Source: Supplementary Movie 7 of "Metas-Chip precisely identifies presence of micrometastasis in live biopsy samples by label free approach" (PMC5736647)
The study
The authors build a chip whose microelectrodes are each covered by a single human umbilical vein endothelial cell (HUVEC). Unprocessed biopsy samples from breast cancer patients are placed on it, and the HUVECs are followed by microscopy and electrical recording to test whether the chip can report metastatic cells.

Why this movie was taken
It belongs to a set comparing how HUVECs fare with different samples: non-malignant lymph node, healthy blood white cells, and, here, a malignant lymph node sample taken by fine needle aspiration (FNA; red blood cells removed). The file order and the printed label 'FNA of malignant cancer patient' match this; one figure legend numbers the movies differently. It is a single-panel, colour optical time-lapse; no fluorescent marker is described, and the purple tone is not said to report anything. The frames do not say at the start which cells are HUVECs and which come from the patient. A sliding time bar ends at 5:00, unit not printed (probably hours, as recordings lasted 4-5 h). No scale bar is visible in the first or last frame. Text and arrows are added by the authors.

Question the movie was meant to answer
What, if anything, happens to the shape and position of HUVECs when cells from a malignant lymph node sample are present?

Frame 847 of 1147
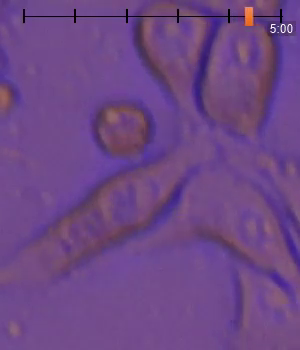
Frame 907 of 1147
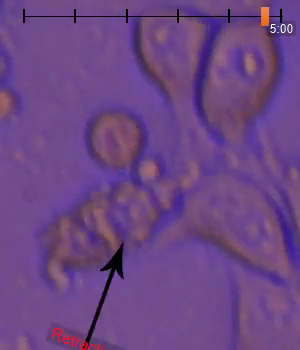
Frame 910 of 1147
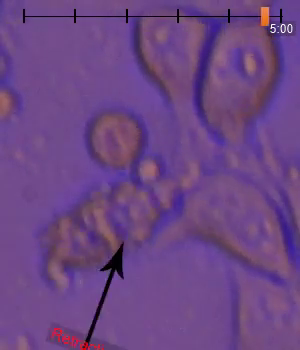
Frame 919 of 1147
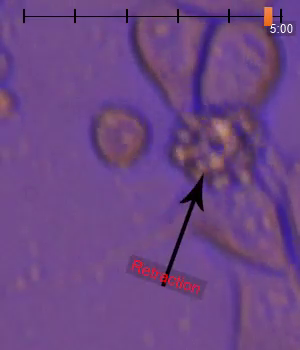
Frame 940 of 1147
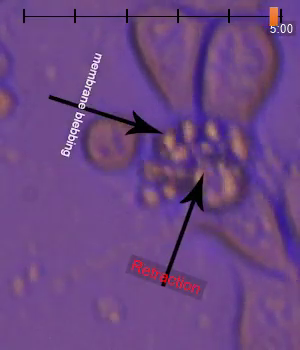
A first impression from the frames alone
The dying HUVEC is hauled onto a shared multicellular contact point. Seen: several HUVECs taper toward one contact zone for hours. After the collapse the blebbing mass does not round up where it lay; it moves onto this zone within a few minutes and stays there. Established: contractile cells move toward adhesions that persist. Inference: contacts at the cluster end outlast the substrate adhesions of the far extension, so death begins with asymmetric detachment and the body stays held to neighbours. That would leave the electrode site uncovered while the body stays near the group.

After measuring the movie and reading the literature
Dying vessel cell snaps toward its neighbours
In one cell in one movie, a blood-vessel cell that suddenly shrinks and blebs beside a patient's cell does not round up in place: within about four minutes it lets go at one end and moves about two thirds of its own length to the spot where it met its neighbours, and two other collapsing cells did not do this.

The test that matters most cannot be run: nothing here labels junctions or adhesions. The one available check, repetition, came out against the reader's mechanism. Of three HUVEC collapses measured, one ends on a shared HUVEC contact.

That one is clear. For nearly five hours the upper HUVEC lies as a long wedge, its narrow end in a zone where several HUVECs taper together. It is intact at frame 905, shrunken and blebbing at 907, displaced at 911 and at the contact zone by 913-919. Each real image spans three file frames, about one minute, so the move takes about 4 minutes; Fig 6j allows up to 6. The centroid moves 146 +/- 6 px, about 50 um or 0.65 of the cell's length (hand outlines), and texture segmentation gives matching late positions. The far end clears first; later, blebs spill part of the way back.

Drift and flow do not explain it. Neighbouring HUVECs and edge debris shift by no more than 4 px per step during the move, though the lower HUVEC shifts 6-7 px later. One punctum in the vacated footprint holds within 2 px; a fainter one wanders about 5 px. The malignant cell jumps 16-17 px at 911 and returns, while the HUVEC passes it. It does not carry the HUVEC, although the Fig 2 caption credits cancer-cell attraction. Whether it triggered the collapse is untested.

Seen: one end lets go, the body shortens along its axis, residue stays behind. Inferred: contractile, apoptosis-like death, and an anchor in the contact zone. In favour of a junctional anchor, the mass ends about 40 px beyond the visible tip. Against it, no neighbour is visibly pulled; in movie 8 a HUVEC inside a cluster collapses almost in place (0.06 of its length); in movie 1 a HUVEC with no clear HUVEC contact shifts 0.26. Shifting did not need a neighbour, and neighbours did not ensure it. One long thin held end may be enough.

Fig 6j shows this event as retraction and blebbing, without comment on direction or anchor. The nearest paper opened, PMC12528690, already describes apoptotic retraction of HUVECs leaving bound remnants; PMC10165398 describes contractile rounding after partial adhesion loss. What remains new is one cell's destination. I found no paper measuring that, but the searches were limited.

Verdict: a real single event, a new example of known behaviour. Test with junction and adhesion labels, and shape-matched paired and isolated HUVECs.

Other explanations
1. Residual substrate adhesion at the tapered end, no neighbour needed (about 45%; the other form of uneven detachment). For: movie 1 shifts 0.26 of its length without a clear HUVEC contact; movie 8, with neighbours, hardly shifts. Against: the main cell goes about 40 px past its visible tip.
2. Full detachment, then sticking to whatever it meets (about 18%). For: very fast, overshoots the tip. Against: direction lies along the cell axis, and field debris shows no flow.
3. The malignant cell drags the HUVEC (under 3%). Against: it stays within 3-4 px of its 907 position while the HUVEC travels about 146 px past it. Its 16-17 px jump at 911 fits a brief push or tug by the collapsing cell. This excludes carrying only; it does not test whether the malignant cell triggered the collapse.
4. Drift, stage movement or splice (under 2%). Against: checks.
5. Mitotic rounding (about 2%). Against: violent, lasting blebbing, fragmentation and a shift off the footprint.

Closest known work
Nearest: PMC12528690 (opened, keyword passages): apoptotic cells, HUVECs included (about 80-99% across cell types), retract and leave substrate-bound membrane footprints, ROCK1-dependent. Same: retraction, blebbing, residue in the vacated footprint. Left as new: only that in one cell the body ended on a contact zone shared with neighbours, about 0.65 of a cell length away.
PMC10165398 (opened, keyword passages): partial adhesion loss triggers active ROCK-dependent rounding with retraction fibres. Differs in being HeLa cells and not death.
PMC7810754 (opened, keyword passages): apoptotic extrusion in epithelium, with cadherin-catenin reduced at bicellular but enhanced at tricellular contacts. Differs in tissue and geometry.
PMC4697439 (search listing only): cancer-endothelium nanoscale conduits; no collapse described in the abstract.

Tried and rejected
Flow or drift: near-static puncta and neighbours. Splice: regular 3-frame holds, no break across 905-919. Carrying by the malignant cell: it does not travel. A first registration attempt failed with a code error and was replaced by template matching. Automatic segmentation before collapse failed because the intact cell has low texture, so hand outlines with vertex jitter were used. Template matching of the malignant cell was poor across 907-913 (0.43-0.63), so its position comes from colour segmentation. Repeat in movies 1 and 8: collapse yes, move to a shared contact no. Searches on direction of apoptotic retraction or neighbour tethering found no direct match. Could not be run: junction or adhesion labels, junction block, shape-matched isolated HUVECs.

